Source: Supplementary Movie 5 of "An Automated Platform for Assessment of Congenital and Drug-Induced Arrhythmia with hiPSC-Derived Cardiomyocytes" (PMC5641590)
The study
The authors use a fluorescent voltage dye and an automated microscope to record action potentials from cardiomyocyte monolayers in 384-well plates, and test reference drugs and disease models.

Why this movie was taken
It shows cardiomyocytes derived from iPSCs of a healthy donor (iCell), treated with 3.7 nM dofetilide, a blocker of the hERG potassium channel, which carries a repolarizing current. Compounds were added about 5 min before imaging. An untreated well was filmed as a companion. Green is the membrane voltage dye VF2.1.Cl (brighter when the membrane depolarizes). Blue is presumably Hoechst-stained nuclei, from a single image taken after the series, so blue is not time-resolved. Single panel, 20x objective, recorded at 33 Hz for 20 s, played in real time; many file frames appear to be duplicates. No scale bar or clock.

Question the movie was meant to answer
What are the timing and shape of the voltage signals, and any accompanying cell movement, in cells given this dose of dofetilide?

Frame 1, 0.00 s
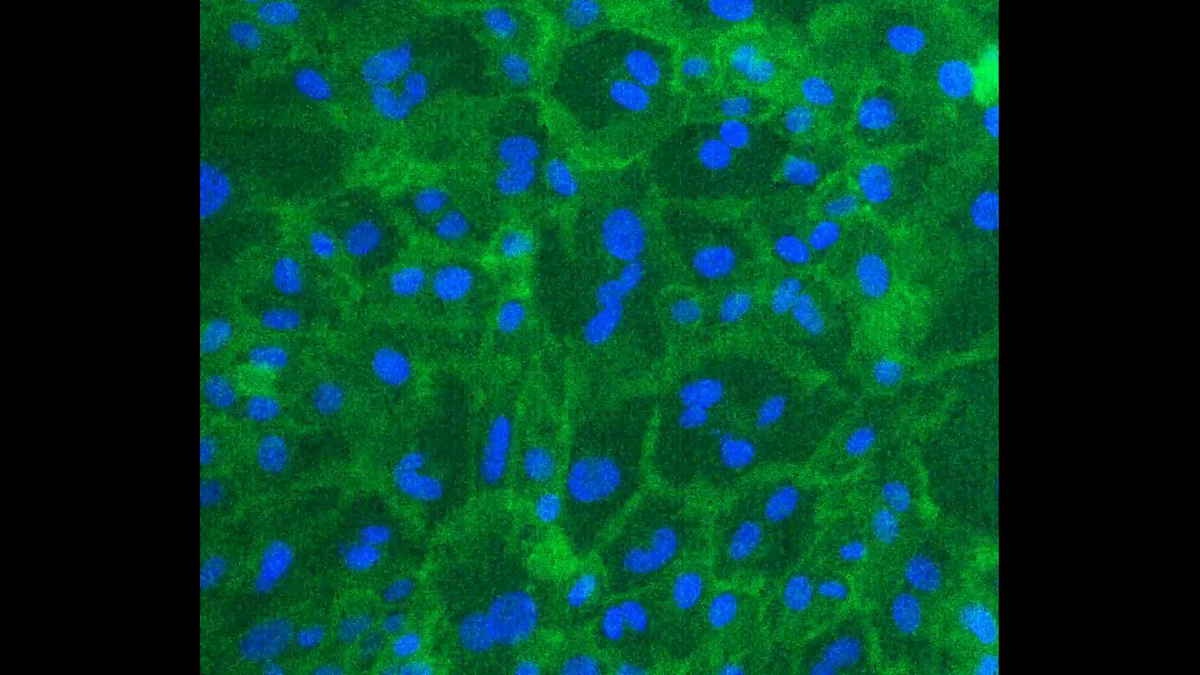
These iPSC-derived cardiomyocytes form a confluent sheet, and VF2.1.Cl in their plasma membranes brightens as the membrane depolarizes. The dye traces many cell borders, where membranes of neighbouring cells meet or overlap, while broad, flat cells look dim. Several closely paired nuclei seem to share one cell body, so some cells are probably binucleate, though the nuclear image cannot show movement or timing.

In such monolayers, cells normally fire spontaneously and gap junctions pass the depolarization to their neighbours. Sodium current drives the upstroke, L-type calcium current sustains the plateau and triggers contraction, and potassium currents, including the hERG current (IKr), return the membrane to rest. These immature cells typically have little IK1, which makes them lean heavily on hERG to repolarize. Dofetilide at 3.7 nM should therefore slow repolarization and lengthen the action potential, and might allow early afterdepolarizations; the untreated companion well is needed to judge by how much.

At this moment the sheet looks intact, about five minutes into drug exposure. Its dye signal is modest and patchy, but the patchiness probably reflects dye loading and membrane thickness or overlap rather than voltage differences. The cells may be between action potentials, but only a brightness change over time can settle that.

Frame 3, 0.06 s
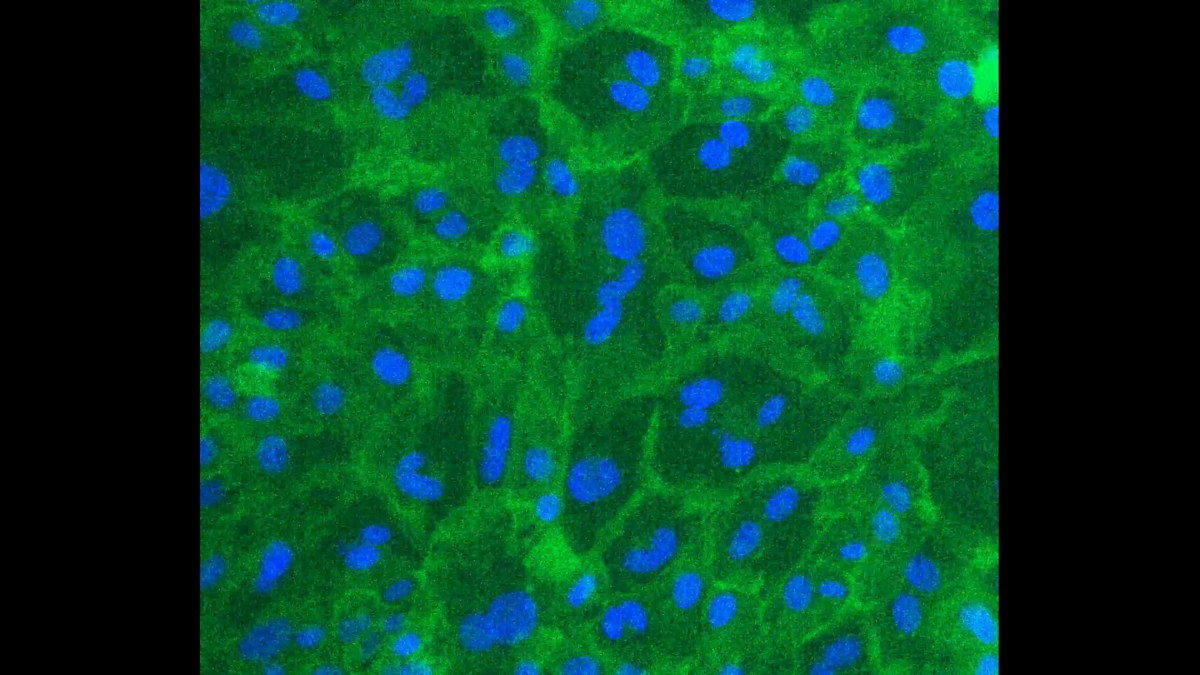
The sheet gives no reliable sign of an action potential or contraction over these 60 ms. VF2.1.Cl becomes about 9% brighter everywhere, and the dim, flat cells gain in the same proportion as the dye-rich patches. An upstroke crossing a well-coupled sheet could look like that. However, the untreated well and the wells given higher doses also start with a dim first view and brighten by 7 to 14%, so this step most likely belongs to the start of recording or video coding rather than to the membranes.

Borders and patches keep their places, so the cells are not visibly shortening. The membranes could be at diastolic potential or held at a steady level within a plateau, since two frames cannot tell these apart. Nothing yet reveals dofetilide's effect, because slowed repolarization can be recognized only once the signal rises and falls.

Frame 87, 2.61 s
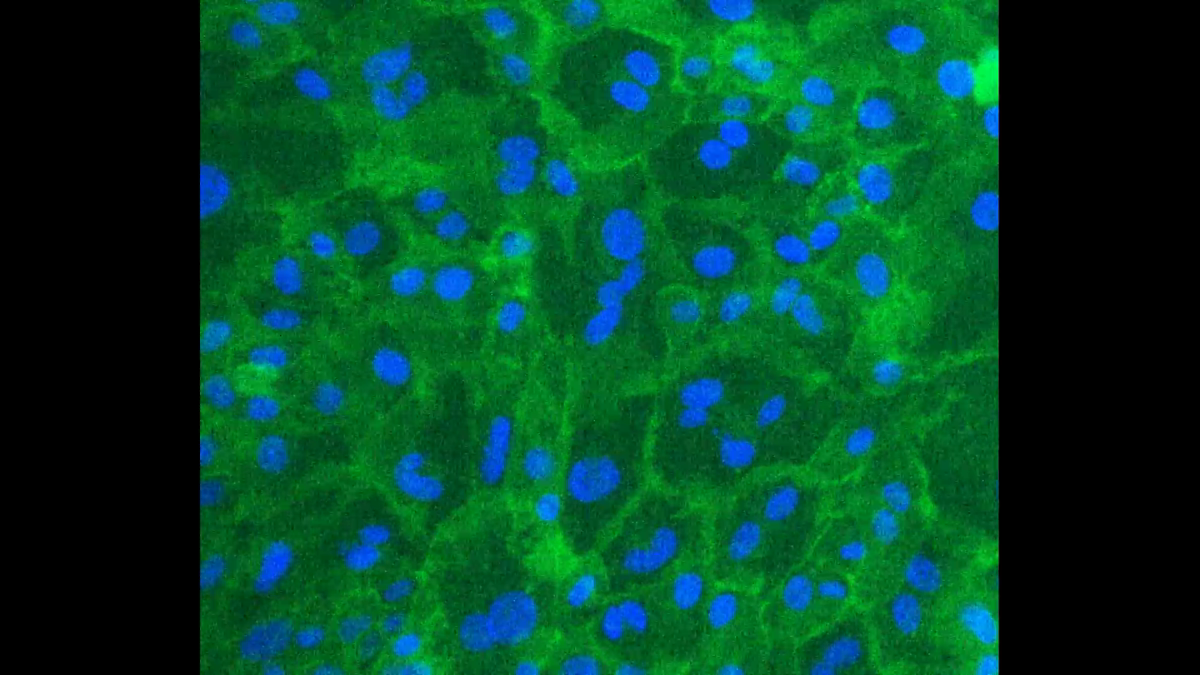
The sheet is most likely held depolarized on a long plateau, which only begins to give way at the end of this interval. VF2.1.Cl stays level across borders, dye-rich patches and broad cells for more than 2 s, sagging by only about 1%. It then shows a slight hump near 2.4 s and falls by about 1.5% by 2.61 s, everywhere at once. A resting sheet should drift up toward threshold rather than drop, so the fall suggests that the steady level was not rest. No upstroke occurs, whereas the untreated well fires every 1.6 s with action potentials of about 0.6 s.

The probable cause is dofetilide. In other work on these cells it half-blocks hERG near 3 nM and lengthens the action potential (PMC5573420). With little IK1 to help, the remaining potassium current would barely outweigh residual inward calcium or sodium current, so voltage could hang for seconds.

The borders hold position throughout, so the cells are not contracting again while the membrane stays up.

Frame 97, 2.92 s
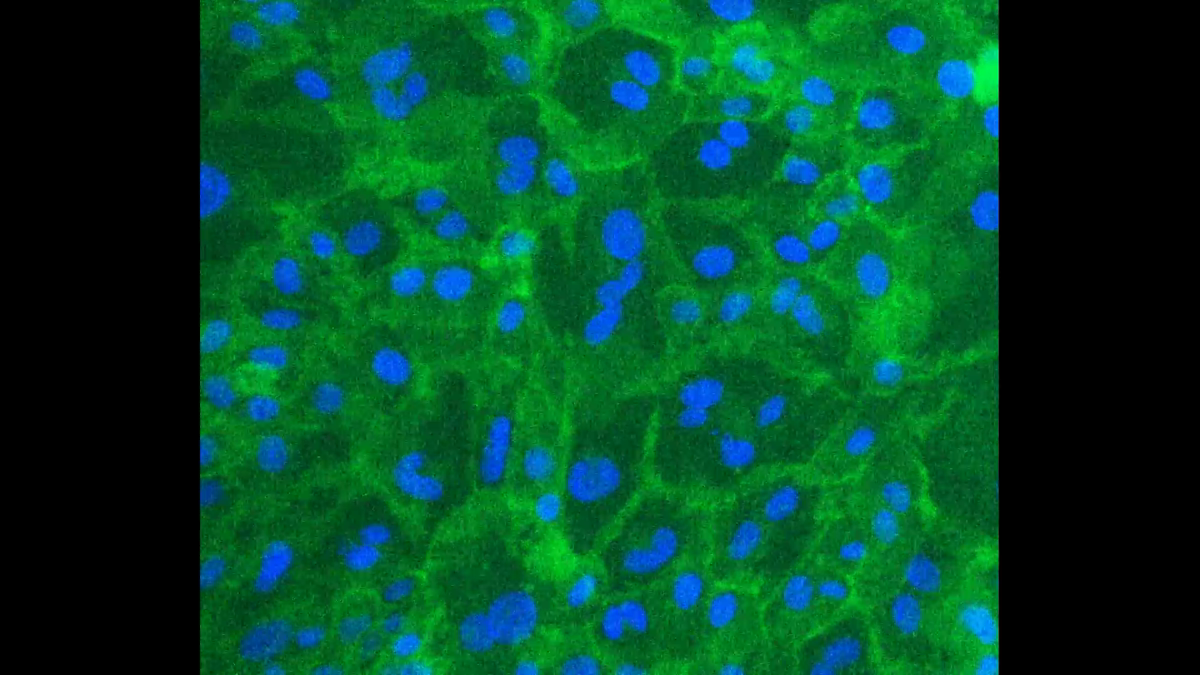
The sheet starts to repolarize, fails, and depolarizes again, most likely in an early afterdepolarization. VF2.1.Cl falls by about another 1% until 2.8 s, then turns and climbs by about 4% by 2.92 s, most of it within one or two views and in every part of the field. In the untreated well a full upstroke from diastole adds about 13%, so this rise is too small for an ordinary beat and starts from a membrane that had only partly repolarized.

In ventricular cells, such rebounds involve L-type calcium channels that recover and reopen in their window range of voltages (PMC6767690). Dofetilide would favour this by weakening the hERG current that should carry the membrane quickly through that range. The movie does not report which current acts here.

The borders keep their positions, so this rebound brings no visible shortening so far. The whole field turns upward together, as expected if gap junctions couple the cells.

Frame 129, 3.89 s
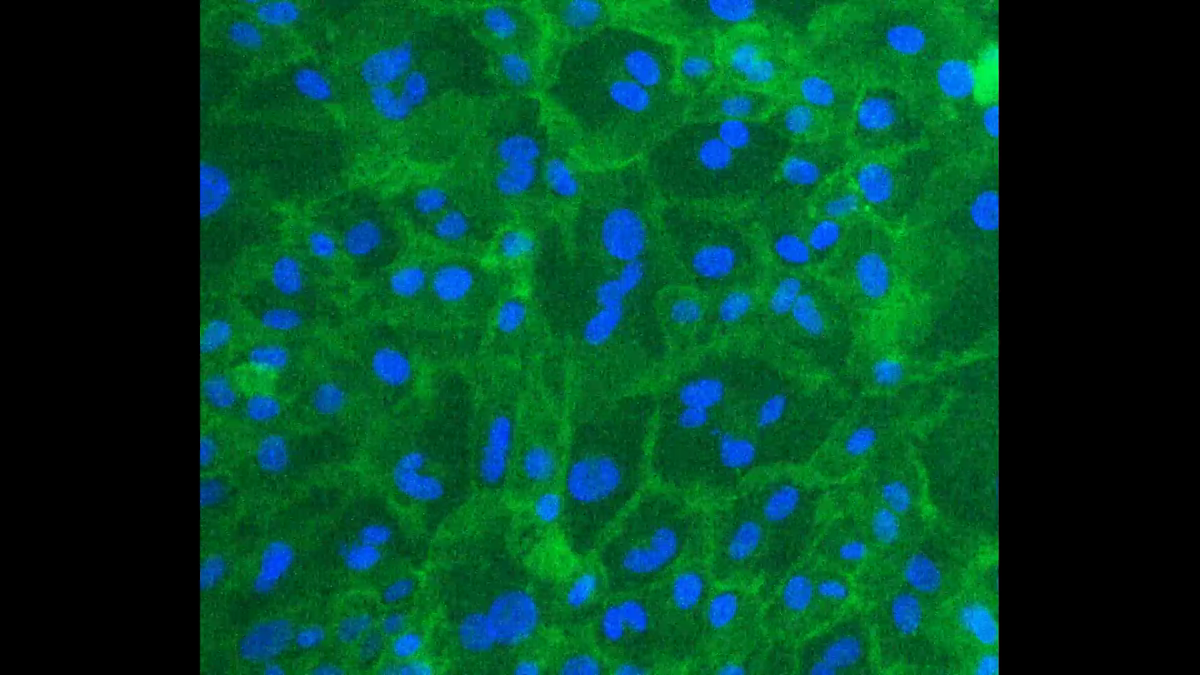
The sheet passes through the peak of one early afterdepolarization, makes a second, smaller one, and then begins to repolarize in earnest. VF2.1.Cl peaks near 2.98 s, declines until about 3.3 s, rises again by about 2% to a second peak near 3.5 s, and then falls steadily by about 5% by 3.89 s. All parts of the field follow the same course, so these are shared voltage swings of a coupled sheet.

The second rebound probably fails to hold because fewer calcium channels have recovered in the short time since the first, while potassium current left unblocked by dofetilide slowly wins. Repolarization then proceeds without another reversal, but gradually: the untreated cells make most of their final fall within about 0.15 s.

The borders stay in place through both rebounds and the fall, so these voltage swings cause little or no contraction. The calcium they let in is probably too little to activate the myofilaments strongly.

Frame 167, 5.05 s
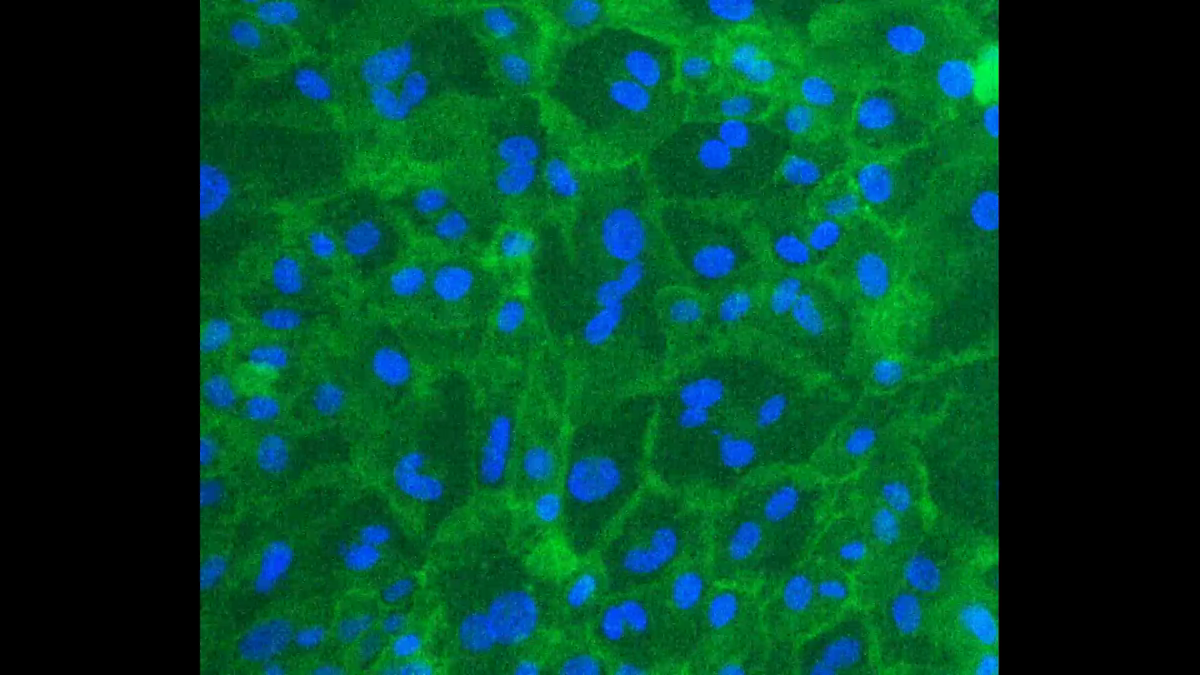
The sheet completes repolarization and rests in diastole for about 0.8 s. VF2.1.Cl keeps falling until about 4.2 s, to a level some 7% below that of the first two seconds, and stays flat until about 4.65 s. It then creeps upward, faster by 5.05 s. The low floor confirms that the long steady level at the start was a depolarized plateau. The action potential already under way when recording began therefore lasted at least about 4 s, against roughly 0.6 s in the untreated well.

The slow climb is probably diastolic depolarization toward threshold, as pacemaker and early calcium currents outweigh the small potassium current of these immature cells. The untreated cells show a similar climb before each beat. Dofetilide at this dose thus delays repolarization greatly but does not prevent it.

The borders hold position, consistent with relaxed cells. The last view at 5.05 s is slightly brighter still across the field, so the next upstroke may be starting.

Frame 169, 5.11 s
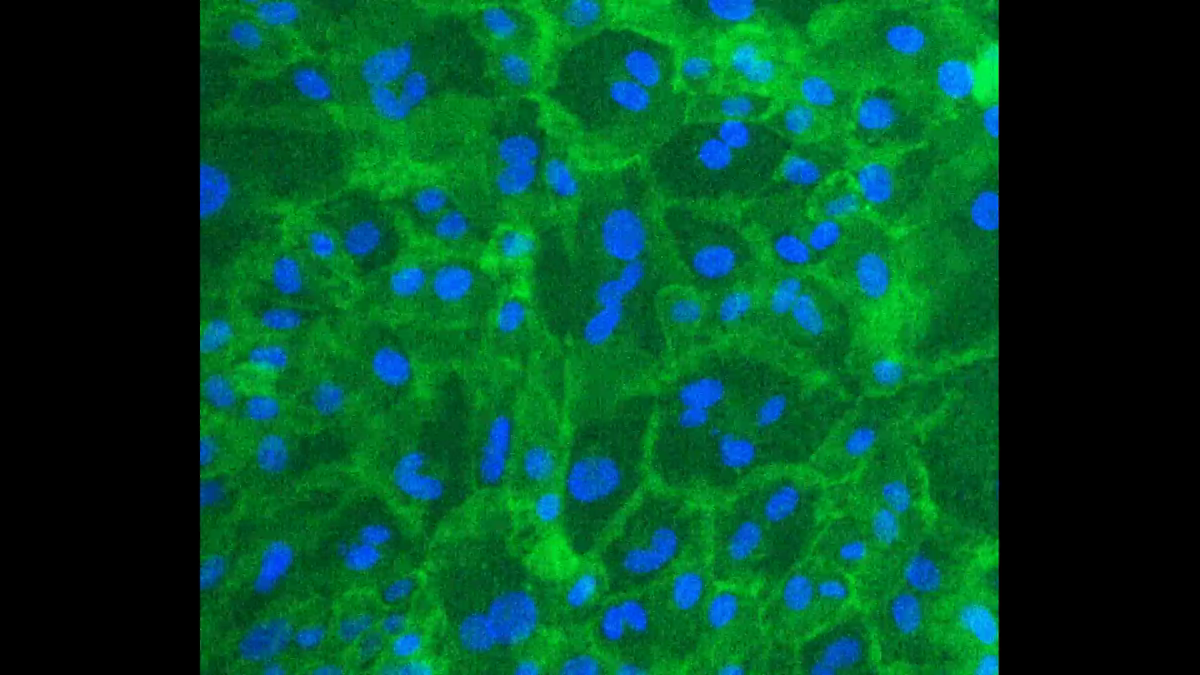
The sheet fires an action potential from diastole: membranes across the whole field depolarize together. VF2.1.Cl brightens by about 11% between 5.05 and 5.11 s along borders, in dye-rich patches and across broad cells, and stands about 14% above its diastolic level. The untreated well swings by nearly the same fraction, so dofetilide has not visibly reduced the upstroke. The darkest flat cells gain less, as expected where dye signal is a smaller part of the light collected.

Sodium current probably drives the upstroke, with L-type calcium current taking over. Gap junctions probably spread it so fast that the sheet appears to fire at once; at this frame rate neither a clear front nor the site of origin can be resolved.

Borders have barely begun to move, consistent with contraction's normal lag behind voltage. Dofetilide's hERG block should matter mainly during repolarization, so the coming fall, timed from this upstroke, is the informative phase.

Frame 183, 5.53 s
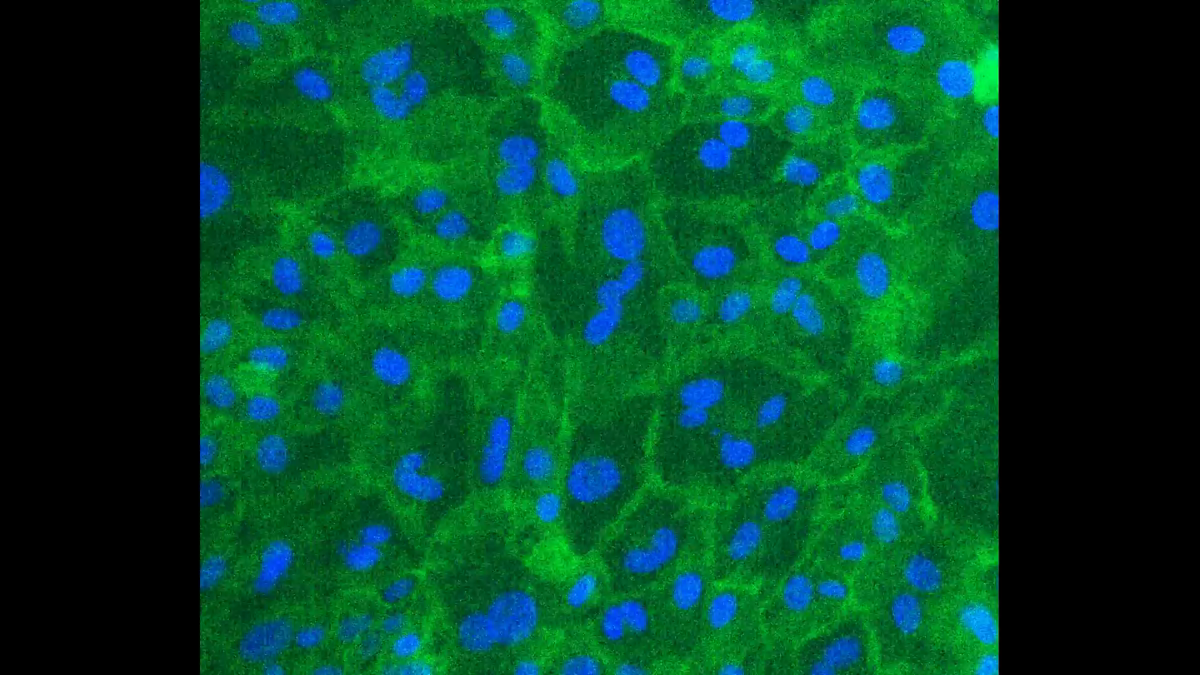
The sheet drops from the peak of its action potential toward a plateau, and it contracts. VF2.1.Cl peaks near 5.17 s, loses about 40% of its upstroke by 5.53 s, and is flattening there, still well above diastole. The early drop probably reflects sodium and calcium channels inactivating; the membranes have not repolarized. The untreated cells sit at a similar level about 0.45 s after their upstroke, but there the signal is about to plunge, whereas here the slope is easing.

The calcium entering during the upstroke evidently triggers shortening. Borders start to move within about 0.1 s of the upstroke, are displaced most near 5.3 s, and are more than half relaxed by 5.5 s. Most shift by a few percent of a nuclear diameter, while some around the thick, dye-rich patches shift by about a fifth. Different regions move in different directions, so this is cells pulling on one another rather than the plate drifting. The displacement is about as large as in the untreated well, so excitation still couples to contraction in dofetilide.

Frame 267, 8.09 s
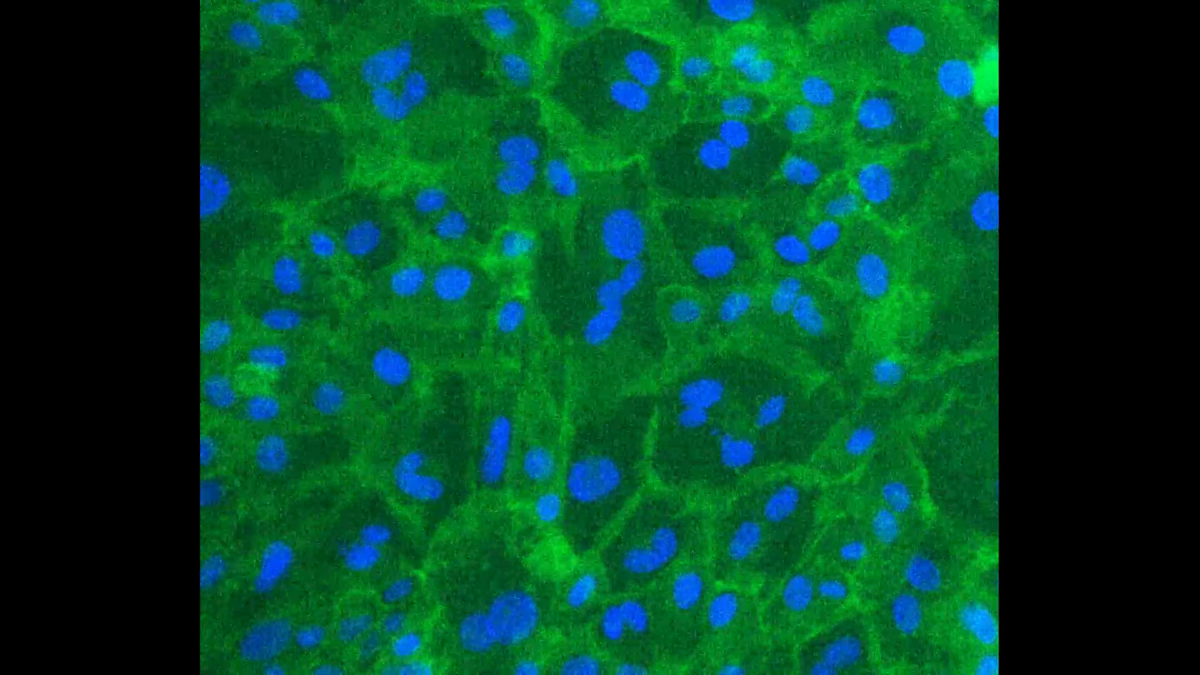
The sheet stays depolarized on a prolonged plateau; it has not returned to diastole. VF2.1.Cl sags only from about 58% to 48% of the upstroke's height between 5.53 and 8.09 s, evenly across borders, dye-rich patches and broad cells. That is still well above the resting level seen before the beat. Three seconds have passed since the upstroke, while untreated cells complete an action potential in about 0.6 s and a whole cycle in 1.6 s.

This is the effect expected if dofetilide leaves too little hERG current to pull the membrane off the plateau. In other hiPSC-cardiomyocytes, blocking only about a third of this current prolonged action potentials and produced early afterdepolarizations, which was attributed to scarce IK1 and IKs (PMC7889062). A small, persistent calcium or sodium current could then balance the remaining potassium current.

The cells nevertheless relax: borders are nearly home by 5.65 s, and the small remaining displacement fades over the next seconds. Calcium is therefore probably being cleared although the membrane stays depolarized.

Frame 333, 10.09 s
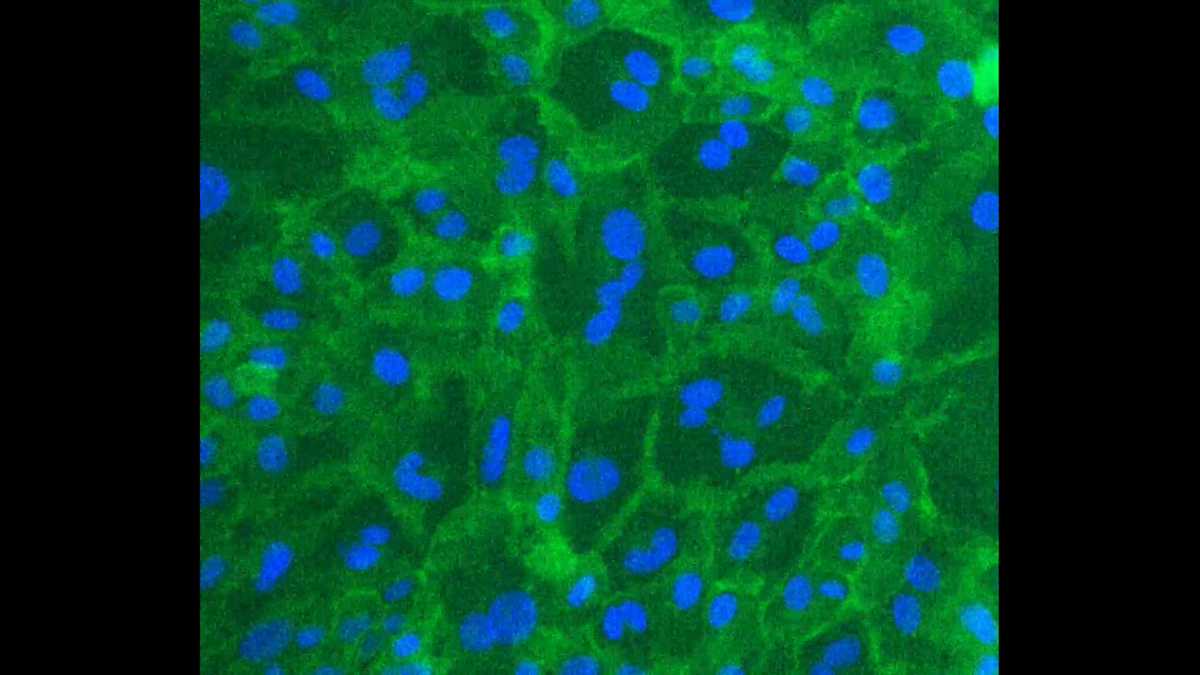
The sheet remains on its plateau for most of this interval, then begins an unsteady repolarization. VF2.1.Cl holds at about 47% of the upstroke's height until 9.2 s, dips slightly, recovers in a small hump near 9.6 s, and then falls to about 26% by 10.03 s. At 10.09 s it has just turned upward again. The course is the same throughout the field, so the coupled cells waver together.

The hump is probably a small early afterdepolarization, in which a few reopened calcium channels briefly outweigh the hERG current spared by dofetilide. The membrane then slips further down, but five seconds after the upstroke it has still not reached the diastolic level. That compares with about 0.6 s for a complete action potential in the untreated well. The upturn at 10.09 s shows that repolarization is again in doubt.

The borders hold position, so neither the hump nor the fall involves visible contraction.

